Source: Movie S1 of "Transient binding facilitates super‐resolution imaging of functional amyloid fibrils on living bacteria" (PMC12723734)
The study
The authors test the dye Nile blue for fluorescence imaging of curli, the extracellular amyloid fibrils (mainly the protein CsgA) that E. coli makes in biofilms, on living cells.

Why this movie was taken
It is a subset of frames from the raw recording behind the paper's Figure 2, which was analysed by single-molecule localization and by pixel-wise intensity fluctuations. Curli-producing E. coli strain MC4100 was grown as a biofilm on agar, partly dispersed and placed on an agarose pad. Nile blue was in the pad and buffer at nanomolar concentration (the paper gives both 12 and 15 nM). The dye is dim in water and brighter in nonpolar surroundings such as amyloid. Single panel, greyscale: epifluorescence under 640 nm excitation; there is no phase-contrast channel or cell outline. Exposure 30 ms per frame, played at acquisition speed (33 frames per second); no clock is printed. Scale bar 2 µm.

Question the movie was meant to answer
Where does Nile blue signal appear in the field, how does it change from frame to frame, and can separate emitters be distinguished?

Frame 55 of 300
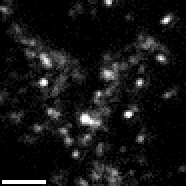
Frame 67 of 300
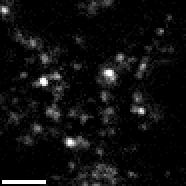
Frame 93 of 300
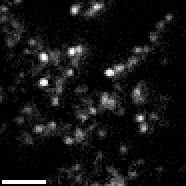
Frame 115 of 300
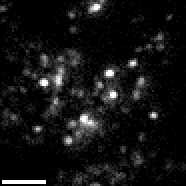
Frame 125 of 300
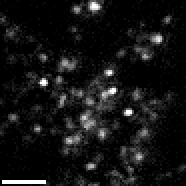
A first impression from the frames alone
The upper-left route is not the same line early and late; it appears displaced by about half a micrometre or more. In frames 1, 26, 52-69 and 86 the upper-left beads fall on one diagonal that ends at the left emitter's upper neighbour. In frames 269, 284, 291 and 300 the beads follow a line that looks about 0.6-0.7 µm to the lower left and meets the left cluster lower down. Single spots on the later line are already lit around 129, 197, 223 and 231. The early end-site goes dark by about 131 and I do not see it refill in the sheets. The far-end site of the upper-right band keeps its place through 269-300, and that band's general route stays put. The notes treat the scaffold as fixed, which may not hold on the left. A flexible curli bundle may have swung or a cell may have shifted. Alternatively, two parallel routes exist and occupancy passed from one to the other; a spacing near a cell width would fit two sides of one cell. I estimated the positions by eye.

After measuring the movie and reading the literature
Two curli paths take turns being bright
A line of glowing dye spots in an E. coli biofilm seems to jump about half a micrometre within nine seconds, but spots on both paths are already lit together in 57 of the first 100 frames, so the jump is probably a change in where dye is bound rather than a moving fibre.

First, what could not be settled. This is one pair of paths in one 9-s clip. No second movie at this dye level exists to repeat it, and a corrected null came out less favourable than the one I first used: only 8.9% of 1,500 random placements of the same strip shapes change as strongly (the earlier 34% in a check used a poorer shape). The cause of the change is therefore inferred.

Curli are amyloid fibres between E. coli cells; Nile blue lights up when bound. The first reader saw the upper-left row of spots lie on one diagonal early and on another, 0.6-0.7 µm to the lower left, late, and asked whether a bundle swung, a cell moved, or two routes exist.

The change of bright line is real: about 0.6 µm at the late bead, with the early end site lit from frame 1 to 130. Movement is not the best account. Spots on both paths are lit in the same frame in 57 of the first 100 frames, and in 15 of 100 with a strict brightness cut. A dark strip gives 13 detections in 300 frames. No peak travels from one path to the other, and neither of the two long-lived early beads moves toward the late path. Regional maps show no drift, though that test is weak for one thin strand.

The brightness change has a plain source: 2 of 36 early-strip events carry 58% of its linked localisations. When they end the line fades, while new events do not fall (7 in the first 100 frames, 14 in the last, p 0.19). Across the field, 50 of 122 tiles change two-fold or more.

Against this, spots within the late strip lie about 0.09 µm further to the lower left after the first third, and part of the late path has no spots at all in the first 100 frames. Different binding sites or a small local movement would both do that. Those in the early strip shift the other way, which does not fit one swinging bundle.

The source paper's 300-s map of the same field shows the late line clearly, weaker spots near the early one and no segmented cell underneath. Its authors warn that sampling need not follow binding and that sparse regions need long acquisition. They do not compare time segments.

So the two-route alternative is supported, the one-cell version is not, and a half-micrometre displacement is unlikely. Loss of strong sites stays open. The finding is ordinary for transient-binding imaging: a caution about short clips.

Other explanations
(a) One bundle swung 0.6 µm: about 6%. For: dominance passes to the late line; exact-shape null 8.9%. Against: both paths lit together, no travelling peak, the two strips' spots shift in opposite directions. (b) Real loss of bright sites on the early path (photodamage, bleached long-held dye, local detachment): about 12%. For: early end site goes from 50 to 4 lit frames per 50. Against: new early-strip events do not fall (7 then 14). Not separable from slow binding in one clip. (c) Small local fibre movement of about 0.1 µm with the rest from binding: about 3%; the 2-px change in the late strip allows it, but a different set of sites would look the same. (d) A cell moved, or two sides of one cell: about 1%; no segmented cell body under the route in the published phase contrast, which is one still image. (e) Drift or splice: below 1%; zero regional shift and minimum adjacent-frame correlation 0.70, median 0.84.

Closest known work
PMC12723734 (source, opened): nearest. Same field, dye and static strands, and the sampling caveat; lacks a comparison of time segments. PMC10100569 (opened at passages): transient-binding maps of prion fibrils with branching and multiple strands; in vitro, Nile red. PMC6321339 (opened at passages): photo-induced loss of binding sites in DNA-PAINT over long acquisitions, bearing on rival (b); DNA probe, not amyloid. PMC12982735 (abstract only): binding kinetics used statistically in DNA-PAINT. Left as new: only the time-split description of this one route pair.

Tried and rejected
Drift by regional maps with imposed-shift control: none. Splices: none. Dark strip: 13 localisations in 300 frames. Overlapping first strips (16 shared localisations) replaced by separated strips. The fixed-offset null (34%) used the wrong late line and is superseded by the exact-shape null (8.9%). Co-occupancy repeated at five brightness thresholds; it persists at all, with fewer frames. Movie S2: too short.

